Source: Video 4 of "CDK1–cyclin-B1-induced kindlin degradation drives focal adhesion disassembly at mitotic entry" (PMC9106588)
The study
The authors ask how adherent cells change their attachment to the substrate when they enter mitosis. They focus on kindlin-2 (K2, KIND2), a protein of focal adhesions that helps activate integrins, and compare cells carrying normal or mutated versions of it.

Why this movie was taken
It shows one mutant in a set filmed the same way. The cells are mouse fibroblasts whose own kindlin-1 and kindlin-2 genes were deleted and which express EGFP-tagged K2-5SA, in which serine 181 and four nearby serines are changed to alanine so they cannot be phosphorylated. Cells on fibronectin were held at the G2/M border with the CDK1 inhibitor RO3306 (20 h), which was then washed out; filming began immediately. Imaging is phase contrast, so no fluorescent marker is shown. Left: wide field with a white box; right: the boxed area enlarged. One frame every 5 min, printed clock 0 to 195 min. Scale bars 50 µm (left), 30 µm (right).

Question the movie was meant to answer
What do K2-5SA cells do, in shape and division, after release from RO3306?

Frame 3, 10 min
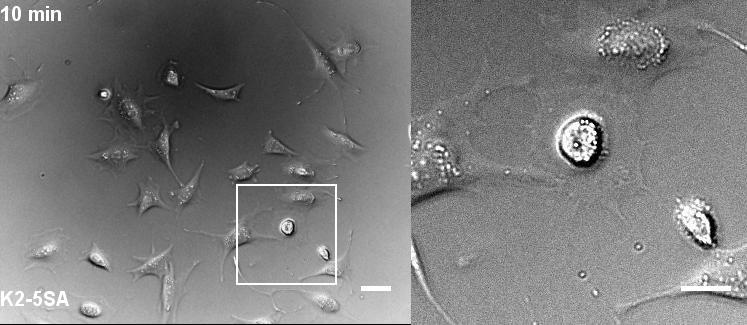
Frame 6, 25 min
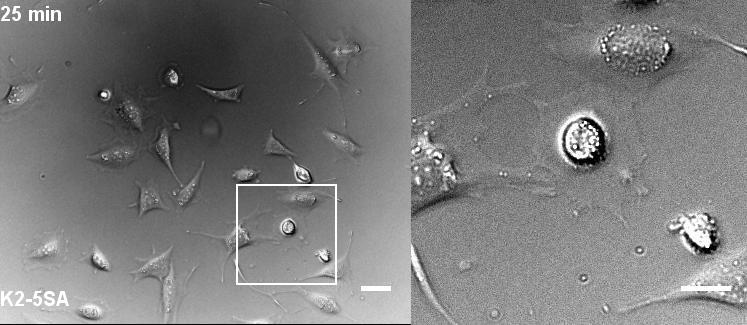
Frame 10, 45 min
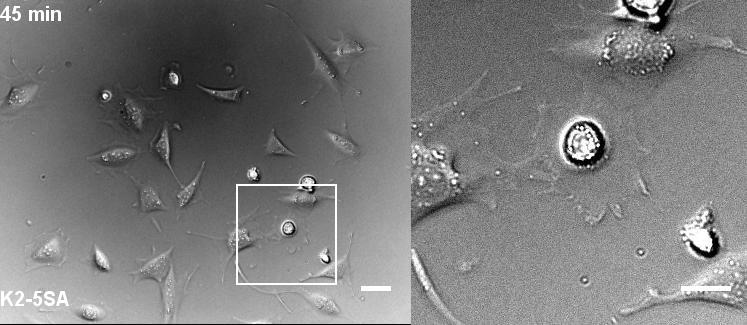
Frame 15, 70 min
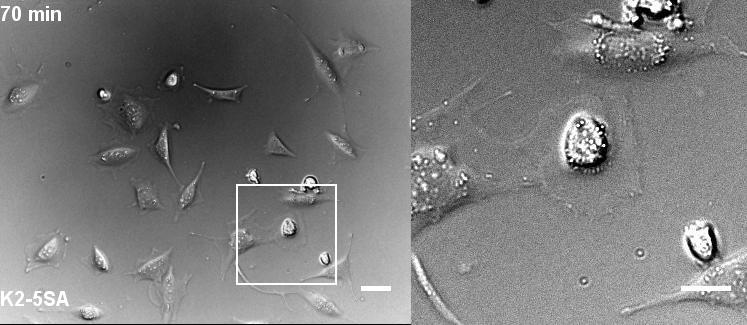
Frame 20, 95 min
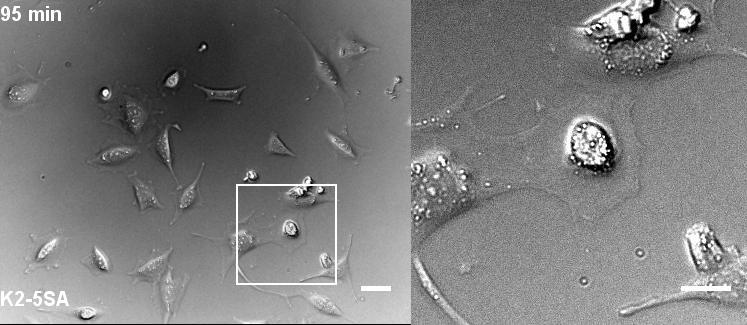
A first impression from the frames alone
The cell body rounds inside a thin sheet that keeps its corners and still ruffles. Seen: the body is a high-contrast sphere or oval for much of the movie, while a very thin sheet with corners surrounds it. Small ruffles flare repeatedly on the sheet's edge (about 25-30, 45-55, 80-85, 105-115, 135-140 and 175-195 min). The isolated cell also contracts to an oval inside a thin margin. Established: mitotic rounding usually withdraws the margin, leaving retraction fibres and residual contacts, and suppresses lamellipodial ruffling. Inference: central contraction may be uncoupled from the periphery, with actomyosin tension rising in the body while the edge keeps interphase-like adhesion and Rac-type protrusion. This is more specific than a failure to round. The sheet could partly belong to the left neighbour.

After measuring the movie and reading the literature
Rounded cell body inside a still-moving thin sheet
In 3 of 11 compact mouse fibroblasts carrying a kindlin-2 that cannot be phosphorylated, a rounded or oval body sat inside a thin, spread, flickering skirt; the paper's own figures already outline such skirts, and the movies do not show whether these cells were in mitosis.

First, what is missing: no movie here marks DNA, adhesions or Rac, so whether the filmed cells are mitotic, and what drives their edges, is untested. One test that could be run went against a special mechanism: the edge ruffles at least as much after the body flattens as while it is compact (bottom edge mean 70.9 against 36.0, medians 27 and 24), and a neighbour's edge ruffles too, though less.

The observation itself is real. A fibroblast entering mitosis normally pulls in its edge and becomes a ball. In the boxed 5SA cell the body stays compact from 0 to 150 min (circularity 0.79-0.88), then flattens without dividing, while a thin sheet reaches roughly 39-59 um from its centre (the edge detector is rough and failed often in one direction). Brief folds on the sheet give 44 and 26 deviating pixels per frame against about 1 in empty areas. The largest right-edge event, at 140 min, is debris, and 175 min may be. The corners shift rather than stay.

It is not general. Of 11 compact 5SA cells cropped in two movies, 3 have a clear sheet, 2 are unclear and 6 have none; 0 of 8 rounded wild-type cells at 15 min have one. One wild-type cell looks compact in a flat margin at 0-5 min, then rounds fully.

The sheet is probably the cell's own. Video 6 shows a 5SA cell without a touching neighbour whose body becomes oval at about 45-60 min inside a complete sheet, until it dies at 205 min. In Fig. 4f the authors draw the margin of apparently the same main-movie cell from 0 to 175 min.

The source paper therefore contains the geometry. Extended Data Fig. 4j,m outline more such cells, and Extended Data Fig. 5a shows fixed 5SA and SWAP cells with spindles inside a spread sheet. This supports failed edge retraction in mitosis for the mutant, but does not date the filmed cell, which was compact at the first frame straight after CDK1 inhibition. Fig. 4k also has 5SA focal adhesions falling from about 48 to about 7 by 10 min, so lasting interphase-like adhesion is not demonstrated.

Outside this paper, Ect2 loss gives the opposite split, flat metaphase cells with timely adhesion loss, and integrin activation is known to block rounding. What remains undescribed is only the ruffling in time, which may be ordinary lamella behaviour. Live DNA, actin and paxillin labels would decide.

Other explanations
(1) Main-movie cell is interphase, G2-arrested, slipping or stressed, with a domed body and ordinary ruffling lamella: about 0.45, compatible with sheet ownership. For: compact at time 0, no division, flattens from 155 min, vesicles accumulate, ruffling is similar before and after flattening. Against: the video is titled 'Mitosis of' these cells; Video 6's cell becomes compact after release. (2) Right and lower sheet belongs to the left neighbour: about 0.1. For: the neighbour touches it and the shared boundary is unclear. Against: Fig. 4f outline and Video 6. (3) A compact cell lying on another flat cell: about 0.05; no second nucleus seen. (4) Drift, halo or debris making the sheet: under 0.03; debris does account for 140 min and perhaps 175 min. (5) Dying cell: about 0.2 as contributor; Video 6's cell dies at 205 min, the main cell is intact at 195 min.

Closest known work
Nearest: PMC9106588 (source, opened): the same geometry, same mutant and apparently the same cell; only the edge ruffling in time is left as undescribed. PMC6122981 (passages opened): Mn2+ or RhoA activator CN03 blocks HeLa rounding; no body-versus-sheet description in the passages read. PMC3763371 (passages opened): Ect2 loss leaves metaphase cells flat although focal adhesions disassemble on time, the complementary split; it cites Dao et al. 2009 on Rap1 (not read). PMC10104879 (passages opened): active Rap1A raises mitotic adhesion. PMC10165398 (abstract only): partial adhesion loss rounds interphase cells.

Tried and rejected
Tests the claim needs but that cannot be run here: DNA state, adhesion, myosin and Rac in the same live cells. A test that came out against special uncoupling: ruffling by phase of the body. Withdrawn from my first draft: a statement comparing detection between two masks, which had no meaning, and a drift figure of 9-12 px (it is about 13). Not usable: WT ring counts (clean for two frames only, then the cell divides); SWAP ring counts of 6-18%, because the moving body and the neighbour enter the ring; Video 6 ring after about frame 22, because the body moves into it. Usable Video 6 frames 13-22: 0.07-1.77% in nine and 5.01% in the last, against 0-0.047% in empty area. Chromosome plates could not be recognised. First crops of the isolated cell missed it. Ruffle periodicity was not tested.

